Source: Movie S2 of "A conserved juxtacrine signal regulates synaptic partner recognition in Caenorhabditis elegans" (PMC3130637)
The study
The authors ask how neurons in C. elegans pick their correct synaptic partners. They use a fluorescent label for contacts between PHB sensory neurons in the tail and AVA interneurons, plus a behavioural test of the PHB circuit, and compare wild-type, mutant and transgenic worms.

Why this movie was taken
It is an example of the behavioural test in one unc-40 mutant, which lacks the UNC-40/DCC receptor; a companion movie (Movie S1) shows a wild-type worm. An adult on a dry, unseeded agar plate is touched on the nose with a hair pick to make it back up. A dry drop of the repellent detergent SDS (0.1% in M13 buffer) is then put near its tail with a mouth pipette. The time spent backing into the drop is what is scored. Single greyscale view, no fluorescence; the caption says the drop is outlined in red. Frame interval and scale are not stated; 378 frames.

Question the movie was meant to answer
How does an unc-40 mutant move after the nose touch and when it meets the SDS drop, and for how long does it back up?

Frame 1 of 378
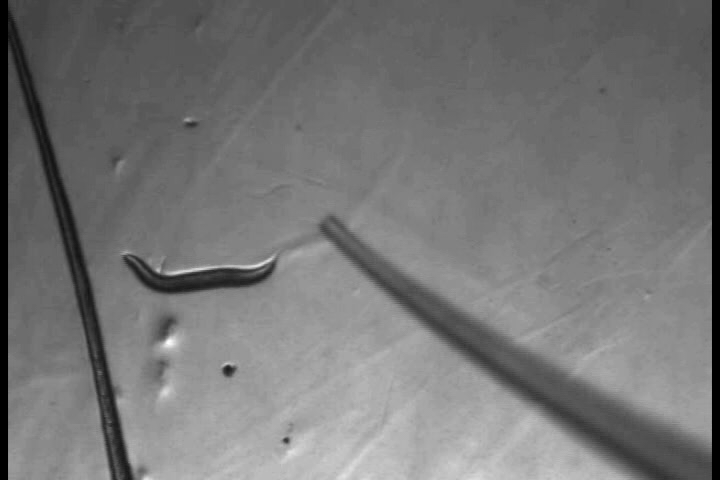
An adult C. elegans is poised for a test of whether its tail can halt a retreat begun at its head. In wild-type worms, nose touch excites head mechanosensory neurons such as ASH, which drive the AVA command interneurons; AVA then activates the A-type motor neurons that send body bends from tail to head, so the worm backs up. The PHB sensory neurons in the tail detect repellents such as SDS and, through synapses onto AVA and other interneurons, cut that reversal short before the animal backs further into danger.

This worm lacks UNC-40/DCC, a receptor best known for netrin-guided axon growth. If PHB and AVA fail to form their normal contacts, the tail should sense SDS but convey it poorly, and backing should last longer. Because unc-40 acts widely in the nervous system, movement itself could also be affected.

No response can be read yet. The body lies in a shallow bend, nearly straight through its middle, and one frame cannot show whether it is crawling or paused. The hair lies beyond one end and the pipette beyond the other, so the head probably faces the hair and the tail the pipette. No drop is outlined, so PHB has probably not yet met SDS.

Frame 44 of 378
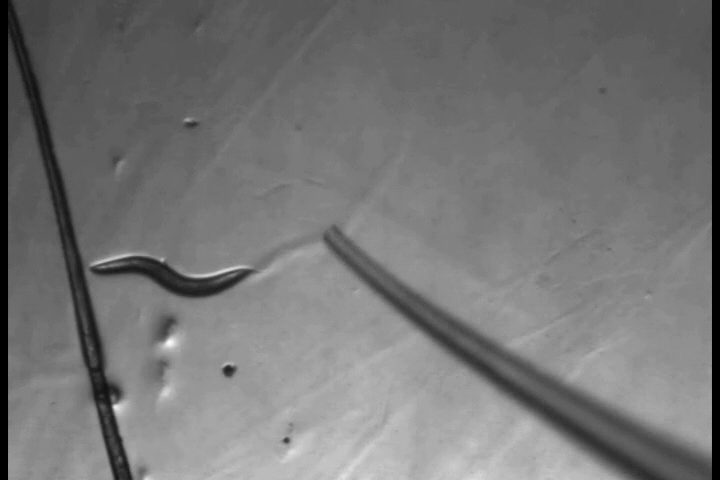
The mutant is crawling forward, head first toward the hair, so the backing circuit has not yet been triggered. A body bend that began near the head now sits behind mid-body, and a new opposite bend has formed in front of it. This head-to-tail wave, together with the lengthening track behind the tail, confirms which end is the head. The head advances most in the first half of the interval and then slows, while the tail keeps moving up.

In wild-type worms, AVB and PVC command interneurons promote forward movement through B-type motor neurons, which contract muscle on one side while the other relaxes. This mutant can evidently still produce that alternation, so its forward motor output is at least working, though one crawl cannot rule out milder defects.

The nose is now almost at the hair, but no touch or reversal is visible. The pipette remains beyond the tail with no drop outlined, so PHB signalling is still untested.

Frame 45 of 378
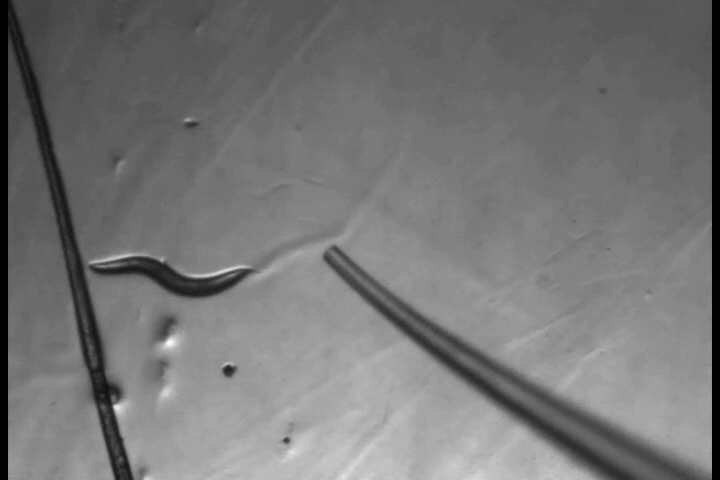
The worm's behaviour does not visibly change over this single frame. Its bends keep the same shape and place, and its nose creeps forward by an amount too small to call a new stroke. The forward motor program has therefore not been replaced by backing: a switch to AVA-driven reversal would show as the head drawing away from the hair and the tail pushing back along its track, and neither is seen. With the nose this close to the hair, a touch could be imminent, but an image cannot show when ASH or the other nose-touch neurons begin to fire.

The only clear movement is the experimenter's pipette, which shifts away from the track behind the tail. No drop is outlined on the agar, so there is still no sign that PHB has met SDS, and the mutant's response to it remains untested.

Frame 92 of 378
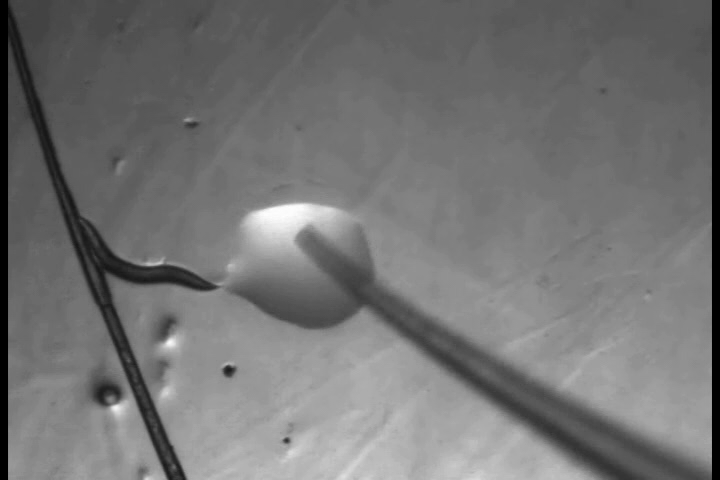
The mutant is still crawling forward and speeds up, steering its head aside beside the hair instead of backing off. The head bend forms while a gap still separates nose and hair, so ordinary steering explains it better than a withdrawal from touch. The head meets the hair only late in the interval, then slides along it until the hair lies across the front of the body. Meanwhile the tail advances by roughly a quarter of a body length, most of it in the second half. Any nose-touch input has not yet produced visible AVA-driven backing.

SDS is delivered late in the interval, and the drop then spreads toward the worm, its edge tapering along the crawling track to the tail tip, probably drawn by capillarity. The tail tip is at or almost at this edge, but PHB's sensory endings lie in the phasmid openings, slightly forward of the tip, so exposure is uncertain. The worm has also not backed into the drop: the liquid has come to it, so the scored response has not started.

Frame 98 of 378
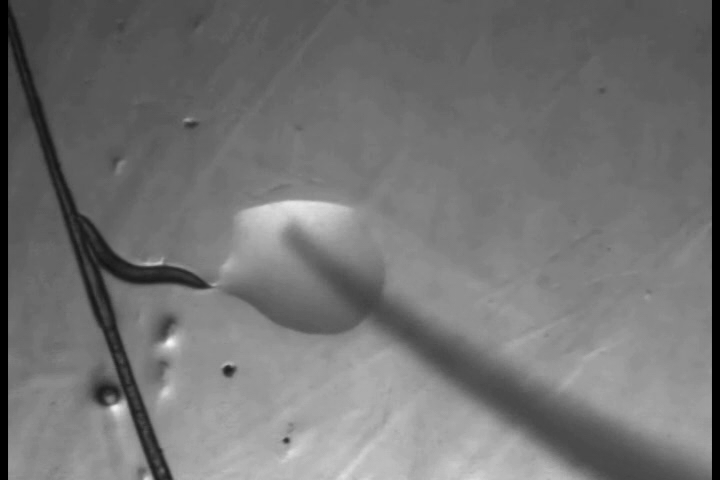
The mutant still has not begun to back up; it keeps crawling slowly forward while the hair lies across its head. Its bends hold almost the same shape as the tail tip draws headward by about 4% of body length. That is too short for a full stroke, but the pace matches the preceding frames. The hair hardly moves at the height of the nose, so the worm is probably propelling itself rather than being dragged. AVA-driven reversal has therefore not visibly replaced forward drive, despite contact or near-contact at the head.

The SDS drop keeps spreading on both sides, and its tapered edge follows the tail tip as the pipette lifts out of focus. PHB's endings may now be close to the repellent, but the worm shows no burst of forward escape. This does not reveal a PHB defect: exposure is uncertain, and the assay asks whether PHB can stop a reversal, which has not yet started.

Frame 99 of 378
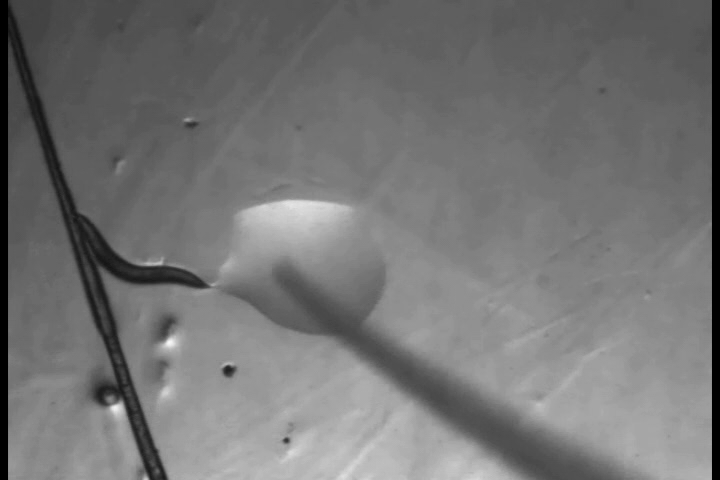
The mutant's behaviour does not visibly change over this single frame. The body keeps the same bends and the head stays against the hair, while the tail tip shifts headward by too little to count as a stroke. A switch to AVA-driven reversal would carry the tail toward the drop, and it does not, so there is still no backing for PHB to cut short.

The tapered edge of the SDS drop still reaches the tail tip, so repellent could be spreading along the wet tail surface toward PHB's endings, though the frames cannot show whether those neurons are responding. The main movement is the pipette being withdrawn, which leaves the drop in place behind the animal. One frame without a burst of escape therefore says nothing yet about the PHB-to-AVA connection.

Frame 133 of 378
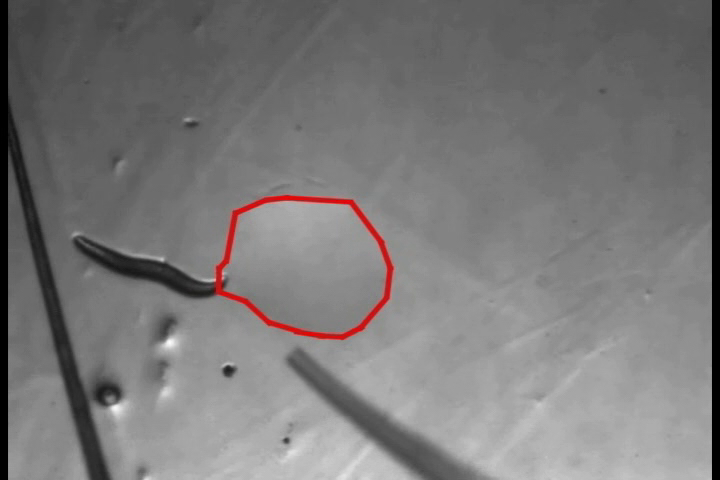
The mutant has begun to back up, so the circuit for retreat can be engaged without UNC-40. It first creeps to a halt while the hair lies in focus across its head. Within about three frames of the hair lifting away the nose draws back slightly, then pauses. By about frame 120 a new bend is forming near the tail, as the bend that lay behind the head shifts forward into a brief hook and then straightens. This tail-to-head sequence fits AVA driving A-type motor neurons. The hair's touch is the probable trigger, since the first retreat follows its release so closely, although a spontaneous reversal cannot be excluded.

Backing is modest, with the tail moving about a tenth of a body length and its tip just crossing the outlined edge. The drop has meanwhile lost its domed shading, probably soaking into the agar, so the tail meets a nearly dry repellent patch. PHB's endings are now probably exposed or soon will be. The scored response is only starting, so whether PHB can stop it remains open.

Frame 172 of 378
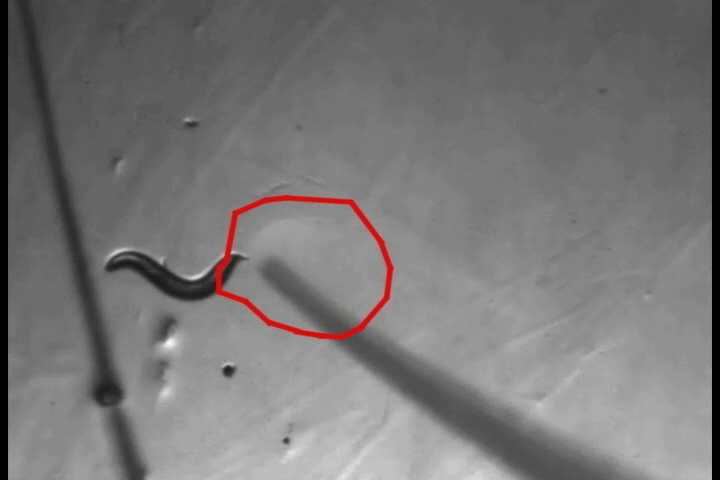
The mutant keeps backing with its tail inside the SDS patch, so repellent at the tail has not yet stopped the retreat. The tail moves slowly, by roughly a sixth of a body length. It nearly stalls at about frames 160–166 and then picks up, while the bend ahead of it stays almost fixed on the agar as the body slides back through it. The head swings to one side and then the other, adding a deep new bend behind the nose. This supports continued AVA-driven backing and A-type motor output without UNC-40.

About a fifth of the body now lies within the outline, so the phasmid openings, and PHB's endings, are probably exposed, although a receding inner edge suggests that the drop is soaking in and the dose is uncertain. The retreat already looks prolonged: the wild-type worm of the companion movie backs into its drop for only about 12 frames, against about 40 here, if the frame intervals match. Persistence is what weak PHB-to-AVA signalling would predict, but slow backing, poor sensing or defects in other neurons could contribute. The hair drifts back near the head without visibly touching it, so it did not cause the pickup by contact.

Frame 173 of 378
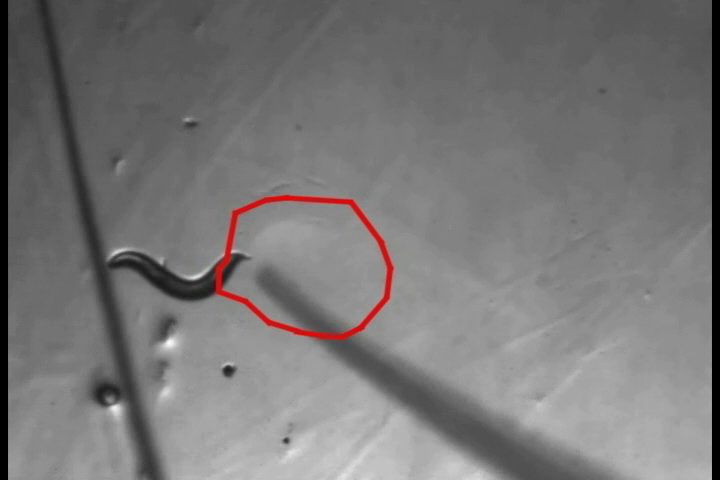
The mutant probably keeps backing: head and tail both shift slightly toward the SDS patch, by only about 2 to 3% of body length at the tail, while its bends keep the same shape. This is too small to show a new tail-to-head wave, but it continues the earlier direction, and there is no pause or switch to forward crawling that would suggest PHB has stopped the retreat.

The important change is at the nose, where the hair swings in until it meets or overlaps the head. If it makes contact, ASH and other nose-touch neurons could renew the drive onto AVA, so any backing that follows would reflect fresh stimulation as well as possible weak PHB signalling. The hair is blurred here while the worm is sharp, unlike in the earlier touch, so it may be held above the animal without touching. The backing was already under way, so this approach did not start it.

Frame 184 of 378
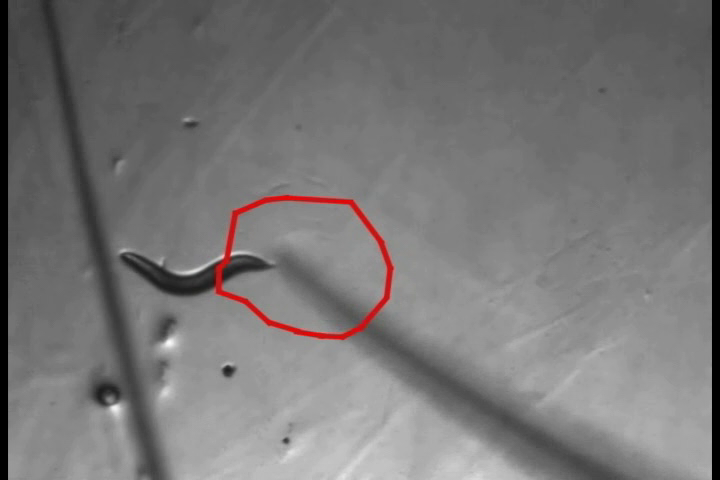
The mutant backs faster, pushing its tail deeper into the SDS patch. It moves little for the first couple of frames, then the nose draws clear of the hair and its hook straightens. The tail follows, moving about 15% of a body length, roughly twice its pace just before this interval. A new bend rounds up just ahead of the tail tip as the bend in front shifts slightly headward, fitting a tail-to-head wave from AVA and the A-type motor neurons. Renewed ASH drive from a touch is possible but not established: the hair stays out of focus beside a sharply focused nose, and the pace was already picking up before it arrived, so the next stroke alone could account for the burst.

About a third of the body now lies within the outline, so PHB's endings are well inside it. The worm shows no turn to forward crawling, as weak PHB-to-AVA signalling would predict. However, a fresh touch, if there was one, could also override a working PHB brake, and the fading patch, probably soaking in, leaves the dose uncertain. The pipette hovers blurred beyond the tail, but no new drop is visible.

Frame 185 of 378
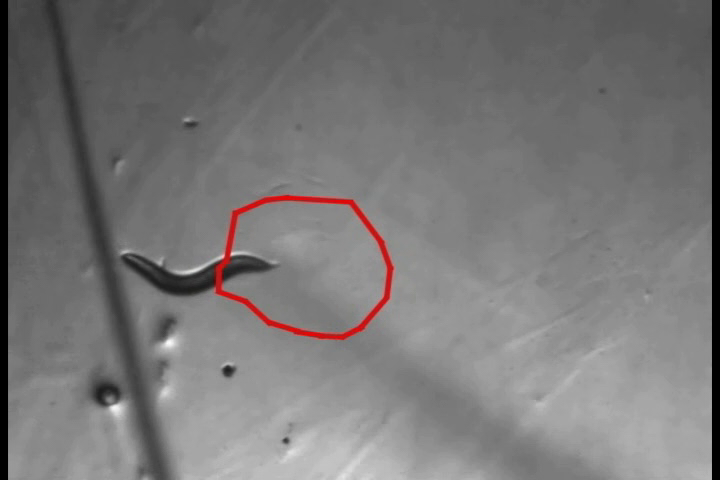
The mutant's behaviour does not visibly change over this single frame. Its bends keep the same shape, and the tail tip edges perhaps 1 to 2% of body length further into the SDS patch. That step would match the recent backing pace, but part of it may be the fine tip becoming clearer as the pipette's blurred image lifts off it. The worm may therefore still be backing. There is no tail withdrawal or forward wave to suggest that PHB input has switched the command circuit from AVA toward forward drive, but one frame is too short to detect a pause.

The main movement is the pipette lifting further out of focus. It leaves no visible new drop, so there is no sign that PHB's repellent dose was renewed, although a thin film could be missed. The hair still lies just ahead of the nose, so further touch input remains possible.

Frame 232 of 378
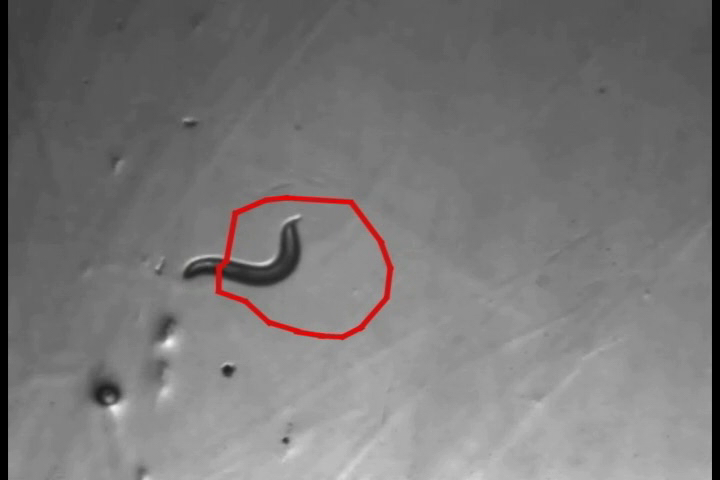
The mutant keeps backing with nothing now touching its head, until about three-quarters of its body lies inside the SDS patch. The hair leaves early, yet the tail moves on by roughly a third of a body length, slower than the preceding burst but faster than before it, and slackening near the end. A new bend forms near the tail and deepens, while the bend ahead shifts slightly headward as the body slides back. This tail-to-head wave fits continuing AVA drive onto A-type motor neurons.

Without touch, ongoing nose input does not readily explain the persistence, though AVA activity could outlast its stimulus. PHB's endings are deep within the outline, while the head remains outside, so SDS should mainly be sensed by the tail. Continued retreat therefore strengthens the case for a failed PHB brake, consistent with weak PHB-to-AVA signalling. However, weak SDS sensing or a low dose in the soaked-in patch remains possible. The tail's sideways curl redirects the path without stopping the reversal.

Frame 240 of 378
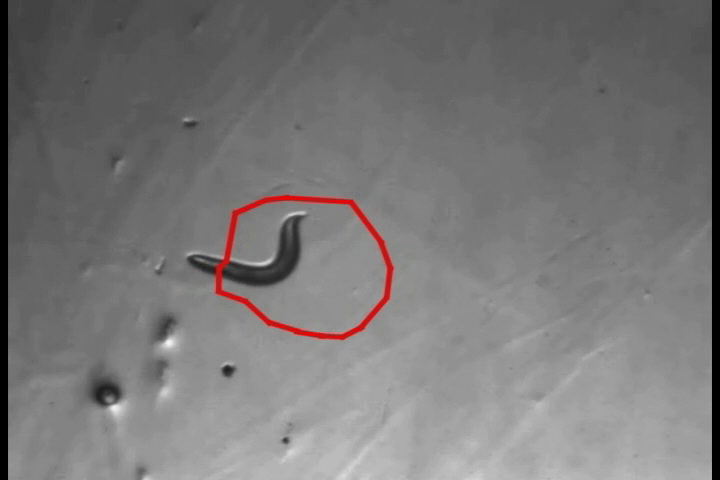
The mutant probably keeps backing, but slowly: its tail tip creeps only about 4% of body length further into the SDS patch and curls more sideways, while the mid-body bend stays almost fixed on the agar. The larger change is at the head, which unbends and swings aside, most clearly late in the interval. A bend running out at the head would fit the end of a tail-to-head wave driven by AVA and A-type motor neurons. However, the nose barely retreats, so an independent head swing, or a slowing of the reversal before a change of direction, is also possible.

In wild-type worms, touch-evoked reversal is usually accompanied by suppressed side-to-side head movement through tyramine from RIM; one swing cannot show whether that control is altered here. The tail does not withdraw and no forward wave appears, so PHB input, if present, has still not visibly switched the worm out of retreat.

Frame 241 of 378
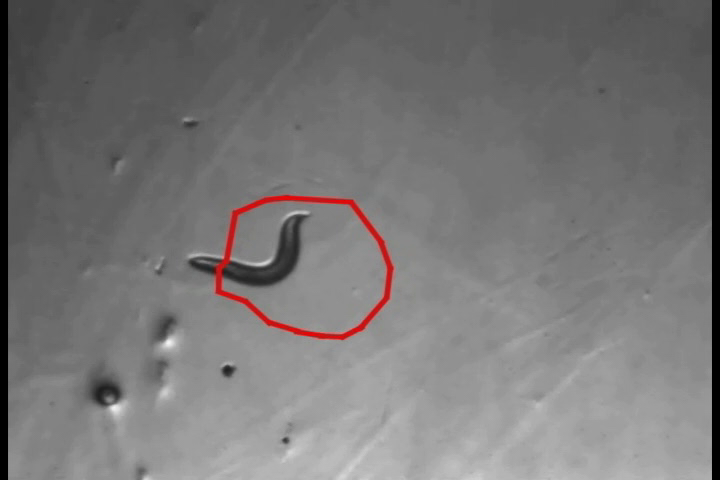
The mutant probably keeps backing: its tail tip slides about 2% of a body length further into the SDS patch while the main bend behind mid-body stays in place on the agar. That is a larger step than the average over the preceding frames, which weakens the idea that the reversal was running down, although one frame cannot establish a change in pace. The nose shifts slightly sideways with little retreat, so the head swing gives no clear sign of a forward wave or a turn.

The tail does not withdraw, so any PHB input to the command circuit has still not visibly ended the AVA-driven retreat. This is more of the same persistence, with no touch at the head to renew it, and it does not separate weak PHB-to-AVA signalling from poor SDS sensing or a low dose in the soaked-in patch.

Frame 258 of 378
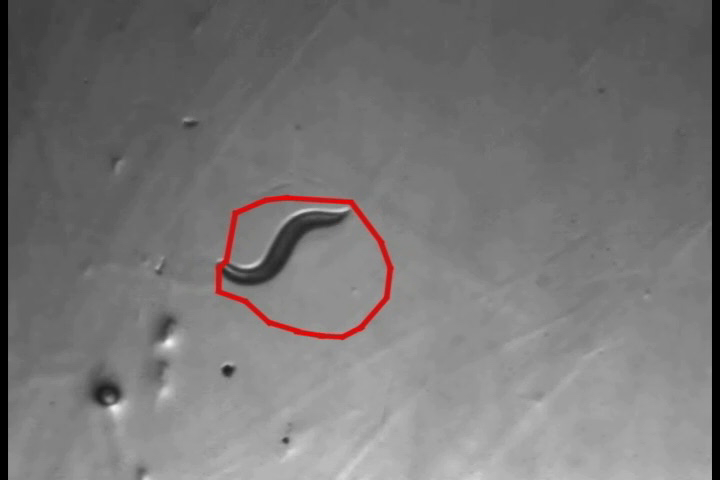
The mutant backs vigorously, and now almost its whole body lies within the SDS patch, so retreat has speeded up rather than run down. The tail moves by roughly a quarter of a body length, about twice its earlier untouched pace and close to the earlier burst, although nothing touches the head. It is fastest in the first two-thirds of the interval and slows to about half that rate by the end. As the body slides back, the mid-body bend shifts headward and the tail's curl opens into a broad bend, with a slight opposite bend starting at the tip. This clear tail-to-head wave fits sustained AVA and A-type motor output, and makes general weakness in backing an unlikely reason for the earlier slowness.

PHB input has still not visibly stopped the reversal, but the evidence is about to become less clean. The nose reaches the near edge, where head neurons such as ASH, known to promote backing from SDS, could sense repellent. The fastest backing came before the nose got there, so ASH is not needed to explain it. Meanwhile, the tail tip nears the far edge, where PHB's exposure may soon end.

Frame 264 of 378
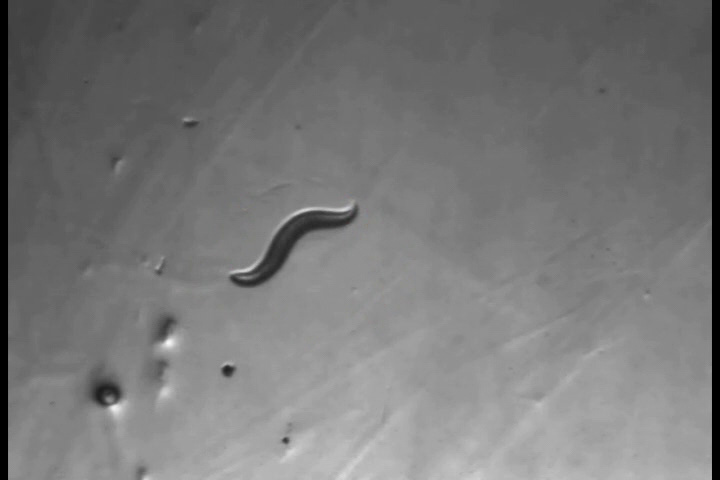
The mutant keeps backing at about its earlier untouched pace, so nothing has yet switched the command circuit out of retreat. Head and tail slide steadily by about a tenth of a body length along the body's curve. The slight opposite bend at the tail sharpens into a small hook while the bend behind the head shortens as the head withdraws through it. A new bend at the tail as an older one runs out at the head fits AVA and the A-type motor neurons continuing to alternate muscle contraction on the two sides.

The tail tip is now at the last outlined far edge, while the nose has been drawn just inside the near edge. The drop's outline disappears after the first frame; this may mark the end of the annotated drop period rather than loss of SDS. From here, continued backing says less about the PHB brake: PHB's exposure may be ending, while residual SDS at the nose could promote reversal through ASH.

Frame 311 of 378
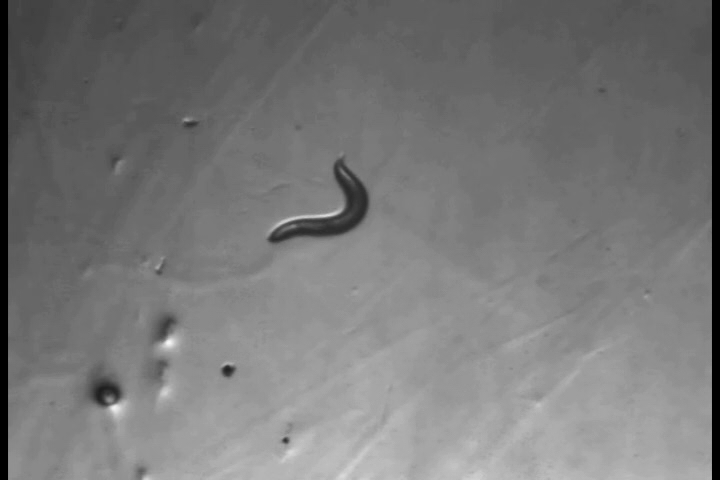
The mutant carries on backing, then slows as the reversal probably starts to run down. Its tail slides steadily by about a quarter of a body length during the first two-thirds of the interval, then by only about a twentieth. The small hook at the tail grows into a deep bend that stays nearly fixed on the agar as the body slides back through it, while the older bend runs out at the head. AVA and the A-type motor neurons are therefore probably still driving a tail-to-head wave, but with less drive late on.

As the tail slows, the head unbends and swings aside. This could be the wave's final bend or preparation to change direction; no forward wave or turn has appeared.

The slowing is poor evidence of a late PHB brake. The tail has moved beyond the last outlined far edge, leaving PHB's exposure uncertain, while the head lies within the former patch, where residual SDS could sustain backing through ASH. Decaying AVA activity is an equally plausible explanation.

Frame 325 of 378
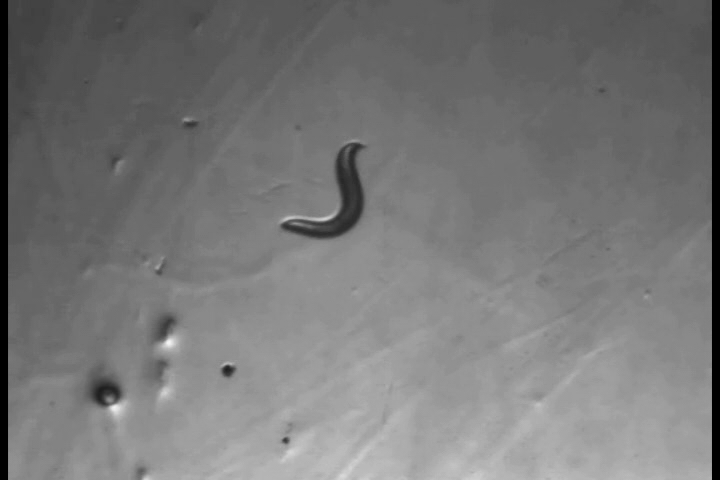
The mutant keeps backing, and its pace recovers rather than fading: the tail creeps at first, then slides on more quickly, for a total of roughly a tenth to a sixth of a body length, part of it sideways swing. My earlier reading that the reversal was running down now looks wrong; the slowing was more likely a lull between strokes.

A new opposite bend forms at the tail tip, which turns into a hook, while the deep bend in front stays nearly fixed on the agar and so passes headward along the body. The head's older bend runs out and the nose withdraws from its track. AVA and the A-type motor neurons are therefore probably starting another tail-to-head wave, and the head swing was the end of the last one rather than a turn.

With no touch on the head, persistent AVA activity or residual SDS acting through ASH could sustain this. PHB's exposure beyond the former drop is uncertain, so this stretch adds little about its brake.

